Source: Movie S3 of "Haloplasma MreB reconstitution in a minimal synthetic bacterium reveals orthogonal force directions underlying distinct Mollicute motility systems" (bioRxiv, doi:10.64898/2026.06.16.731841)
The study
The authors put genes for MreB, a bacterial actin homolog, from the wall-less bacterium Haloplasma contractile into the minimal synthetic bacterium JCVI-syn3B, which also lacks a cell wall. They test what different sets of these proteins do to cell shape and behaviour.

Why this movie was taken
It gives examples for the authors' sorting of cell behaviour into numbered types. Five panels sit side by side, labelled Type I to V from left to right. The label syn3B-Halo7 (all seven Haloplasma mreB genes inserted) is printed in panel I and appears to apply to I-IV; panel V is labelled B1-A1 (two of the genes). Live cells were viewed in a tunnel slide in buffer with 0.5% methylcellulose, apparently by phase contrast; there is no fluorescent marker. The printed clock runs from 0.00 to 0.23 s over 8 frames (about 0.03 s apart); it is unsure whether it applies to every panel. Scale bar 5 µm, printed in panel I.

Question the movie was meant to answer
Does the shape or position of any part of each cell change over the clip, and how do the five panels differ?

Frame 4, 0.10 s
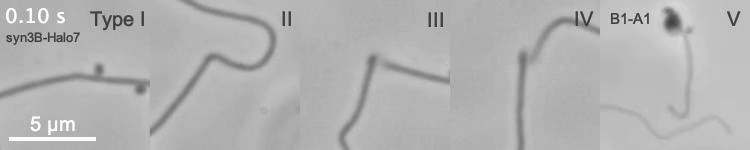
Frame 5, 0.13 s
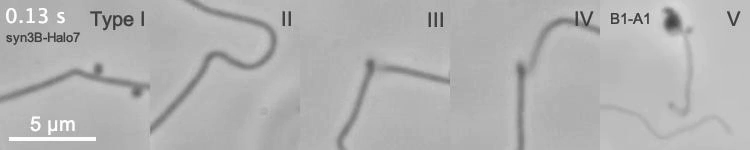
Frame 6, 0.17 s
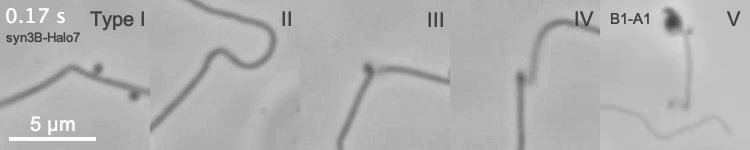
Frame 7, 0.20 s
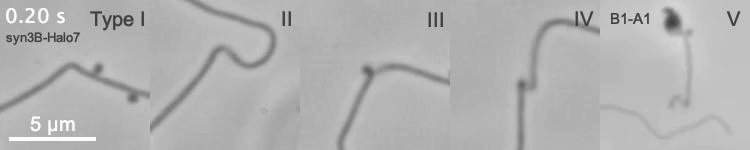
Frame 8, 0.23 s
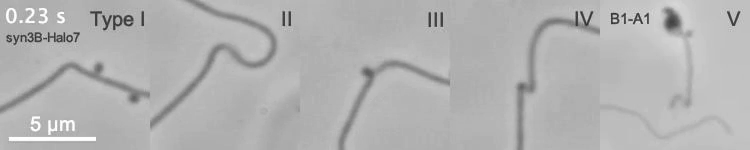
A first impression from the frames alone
The corner splits into a smooth bend that opens and a compact knob that separates from it. From 0.00 to 0.10 s the sharp corner and the cell's change of direction are at the same place. By 0.20-0.23 s the main turn is a rounded arch on the arm, and the dark knob lies apart from the arch top by about 1 µm or more, against the lower arm. So the corner has not just moved: the net turn and the compact feature have come apart. The notes place Type IV shortly after this in the same cell, where the arc holds while the dark feature leaves. Loop birth could therefore be a shedding event, in which a corner sharpens out of plane, closes into a loop and leaves an ordinary bend behind. That would link loop formation and loop displacement as one process.

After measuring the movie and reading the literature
A sharp corner splits into bend and knob
Twice in one thread-like minimal bacterium carrying seven Haloplasma MreB genes, a sharp corner split within about a quarter of a second into a dark, probably looped knob that travelled away and a smooth bend that stayed behind.

First, what is missing. Both measured events come from one cell. No second cell was measured, the two S1 crops sampled gave no clear repeat, and nothing here tests cause. Figure 3, fig. S5 and the model text were not opened before the calls ran out.

These wall-less cells are long flexible threads bent by bacterial actin. The question is whether a corner that becomes a 'loop' simply tightens, or splits in two. In 2 of 2 measured events it splits.

In panel III the corner holds nearly the whole turn, 97-103 degrees, in frames 1-3. By frame 8 the dark knob holds 26 and a smooth arch holds 58, and they lie 1.6 µm apart. The sum falls somewhat, from 98 to 78-84. Panels III and IV are nearly continuous stretches of Movie S5. A curvature map from a fixed bud, the test the first reader proposed, shows one moving corner peak until frame 31, then a wide peak that drifts 1.3 µm and settles, and a narrow one that runs off at about 15 µm/s.

Movie S4 holds the second event. Knob turn falls from -122 to -14 degrees over eight frames while the bend behind it grows from -6 to -118. This knob runs toward the bud, the opposite way, and the bend again trails. A plain travelling curve in the same frames leaves nothing behind. A B1-A1-B2-A2 cell looks similar by eye only.

Some results limit the idea of a direction-neutral loop. In S4 the knob's turn passes zero and reaches +67 degrees by frame 16, partly because another bend arrives. In S5 the knob later sits at a new corner. In S4 a knob is already present at the corner in frame 1. Neutrality is at best temporary.

Seen: one feature becomes two, and the turn moves from one to the other. Untested: that the knob is a closed loop, and that the bend is passive, not an actively curved stretch. If the distant arms keep their directions, geometry alone nearly fixes the sum.

The authors already describe curve, loop and loop travel as a continuum and draw it. Their Figure 2E shows the bend that remains, but the arrows follow only the knob. Their simulated loop trails a shallow bow. The nearest other paper opened, on travelling kinks in Spiroplasma-type syn3B cells, has no such split in the passages read. What is left as new is small: the measured division of the corner's turn, in one cell.

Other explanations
(1) Focus or projection only: against, bend and knob reach 1.6 µm (III) and 5 µm (S4) apart with the bend in focus; below 5%.
(2) Two features from the start: against, one corner peak in S5 frames 19-31 and S4 frames 1-3. But S4 frame 1 already shows a dark knob at the corner, so a tight loop hidden in the corner before the split is not excluded there; about 15%.
(3) The arch is a newly made active curve next to the knob: the near-constant sum is weak evidence against it, because distant arms that keep their directions would force that sum by geometry; about 25%.
(4) The bend is a stretch left in an actively curved MreB state: not excluded; about 25%. It holds for at least 1 s in S5, and a bend at a similar place (6.3 µm from the bud) is present at the start of S4; the stretch between was not traced.
(5) Attached particle or bleb: against, it arises at the corner, travels and opens into a Z while the real buds stay put; below 5%.

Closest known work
Nearest: the source preprint itself (10.64898/2026.06.16.731841, passages read): same cell, same events, same curve-loop-travel sequence. Left as new: only the measured split of the corner's turn and the bend on the trailing side.
Nearest other paper opened: PMC13310577 (passages only): Spiroplasma MreB4/MreB5 in syn3B; a handedness kink travels along a helical cell. Same host and travelling feature; no loop or left-behind bend in the passages found.
Not opened (search abstracts only): PMC9710875, PMC9663586, PMC8432965, PMC13310574 (Spiroplasma-type kinking and swimming); PMC8960877 (filopodia coil through twist); PMC6030325 (soft-rod mechanics). That a loop in a rod can carry little net direction change is established rod mechanics.

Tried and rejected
Against the reading: the sum of turn in event 1 is not constant (98 to 78-84 deg); the arch drifts before settling; the knob junction does not leave during III; in S4 frames 11-16 knob turn goes from +11 to +67 deg and the sum falls from -129 to -72 deg, where another bend arrives and the Z opens; the knob sits at a new corner in S5 after about frame 57; a knob is already at the corner in S4 frame 1; no clear repeat in the S1 crops.
Tests needed and not done: measured events in other cells; how many loop events in all show the split; contour length inside the knob (the bud-to-image-row length fell from 19.35 to 17.45 µm and rose again to 18.9 µm, but its end is not fixed on the cell); any test of passive against active bend. These could not be run as the call limit was reached.
Matching panels to S1 was weak (0.53-0.75).

